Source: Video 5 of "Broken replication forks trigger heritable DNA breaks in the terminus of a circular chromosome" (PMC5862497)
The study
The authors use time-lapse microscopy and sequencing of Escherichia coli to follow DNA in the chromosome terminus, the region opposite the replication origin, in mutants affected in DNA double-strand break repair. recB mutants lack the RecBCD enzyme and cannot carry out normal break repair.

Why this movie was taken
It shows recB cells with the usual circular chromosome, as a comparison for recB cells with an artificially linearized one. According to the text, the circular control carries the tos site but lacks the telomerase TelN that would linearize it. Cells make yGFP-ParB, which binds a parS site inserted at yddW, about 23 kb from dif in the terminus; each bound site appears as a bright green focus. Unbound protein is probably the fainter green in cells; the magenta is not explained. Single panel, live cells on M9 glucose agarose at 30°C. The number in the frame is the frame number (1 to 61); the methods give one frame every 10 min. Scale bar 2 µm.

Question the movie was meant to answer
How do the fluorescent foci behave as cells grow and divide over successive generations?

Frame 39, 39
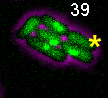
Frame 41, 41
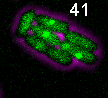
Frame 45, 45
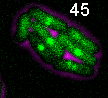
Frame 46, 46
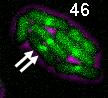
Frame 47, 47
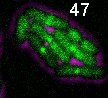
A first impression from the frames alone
Keepers of unequal divisions often show two adjoining foci, as if both termini went to one side. Seen: at frames 38-39 all compact ParB signal lies in one daughter as two adjoining foci while its sister has none. At frame 51 two neighbouring central keepers each show two adjoining foci, and their far sisters have none. At frame 18 the keeper's focus is brighter than either dim focus at frame 17. Inference: degradation of one terminus predicts one remaining copy in the keeper. Capture of both copies, by pulling through a septum that is not yet sealed or by a broken terminus staying with its sister, predicts two. Foci alone cannot count copies, because early replication or a stretched locus would look similar. If real, some apparent losses would be mis-segregation of DNA rather than destruction.

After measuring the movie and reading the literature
Focus-keeping daughters sometimes, not usually, show doubled spots
In 3 of 6 unequal divisions of repair-deficient bacteria the daughter that kept the fluorescent tag near the chromosome's end region clearly showed two spots for a while, but ordinary cells did too, and only one crowded case looks as if both copies really went to one side.

The tests that would settle this claim could not be run: copy number cannot be read from clipped foci, and the movie has no septum marker, no second locus and only 10-min sampling. The repeat test came out against it: 0 of 3 other movies showed a clear keeper doublet.

In recB cells of E. coli one daughter of some divisions loses its terminus focus while its sister keeps one. The first reader saw two adjoining foci in keepers and suggested that both termini had gone to one side. The doublets are real structure: simulated single foci never split, while pairs 0.4-0.5 um apart were resolved about half the time. But among six unequal divisions that I could follow, three keepers were clearly double (B, Q, P2), two were single (A, C), and one (D) was double only around septation. A daughter of an equal division and an undivided cell showed the same pairs. Doubling is therefore not shown to be special to keepers.

One cited case contradicts capture. P2's sister kept its own distant focus for frames 48-50 and lost it by 51. One case favours it: in Q the foci at 49 lie on opposite sides of the line joining the interstices at the constriction, at 50 and 51 both lie on one side, and one remains at 54. That is 1 of 6, in a crowded part of the colony, with cell borders judged by eye. B's total focus signal also rose after division, but a control daughter swung as much. The frame 18 brightening is within scatter.

The source paper proposes that septum closure cuts the linear arm near dif, leaving the keeper a sigma chromosome with a short, slowly degraded tail. I infer that such a tail could sometimes carry a second yddW copy, which would make a keeper double and then single, as in Q and perhaps B. The paper draws one star in the keeper, and nothing I viewed counts keeper foci. S2 Table shows more two-focus yddW cells in recB than in RecB+, with little change for ydeV or pspE, but errors are large. Figs 1 and 3 and S1-S5 Figs were not opened as images.

Verdict: doublets are seen; specificity to keepers, copy number and mechanism are untested. Wholesale mis-segregation is not supported. A retained tail copy is the most interesting reading left, and it extends a published model rather than opposing it.

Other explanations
(1) Second marker copy kept on the short DNA tail of the sigma chromosome, about 20%; could fit 2 of 6 (Q, B). For: the paper's model leaves a shortened, slowly degraded tail in the keeper; yddW (1565) lies between dif (1588) and the terA side, so some tails should carry it; Q and B go double then single. Against: A and C single, P1 lost its copy in place, doublets in non-losers, no repeat. My inference; untested.
(2) Whole-terminus capture through an open septum, about 5%; Q (1 of 6) could fit. Against: P1; the two papers tie loss to septation and later DNA degradation.
(3) Early replication of the keeper's locus: possible for P2, unlikely within 10-20 min in B; untested; included in the 65%.
(4) Noise splitting a single saturated focus: 0/1000, rejected for resolved pairs.
(5) Misassigned foci in the crowded colony after 46: about 10% as the whole account of Q and P; not excludable.

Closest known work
Nearest: PMC5862497 (opened; source). Same cells and loss; proposes a shortened tail in the keeper. Keeper doublets are not reported in the parts read.
PMC5638614 (opened, passages): same loss at septation in one daughter, two foci usually beforehand, no loss at other times, dimer breakage loses both foci. P1's late loss (focus present 48-50) differs slightly, but true septation time is unknown.
PMC7326373 (opened, passages): keeper has a circle with a short linear tail; more than two terminus foci never observed.
PMC5345879 (abstract only): FtsK can move up to 80% of a chromosome between daughters in misplaced divisions; different mutant.
Left as new: only the description that 3 of 6 keepers here are transiently double, which non-losers share, plus the untested tail-copy idea.

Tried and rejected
Intensity copy counting: failed, clipping and two-fold scatter. Noise splitting: rejected; the first simulation used too little noise (SD 28 vs 42 measured) and no positive control, rerun with both. The 42 was measured over a patch that may include cell edge, so it is probably an upper value. Doublet as keeper-specific: rejected by equal-division and undivided cells. Both central keepers' far sisters lacking foci: rejected for P1 until 51. Frame 18 brightening as two copies: within scatter. Wide aperture on Q at 49 gave a negative value, probably because it fell between the foci or its ring included them or the arrows; not used. B's wide aperture rose at 38-39 (51, 70, 94) and fell to 72 and 44 at 40-41, which favours an extra copy in the keeper, but the equal-division daughter shows a similar swing (59, 88, 41 at 38-40), so it does not discriminate.

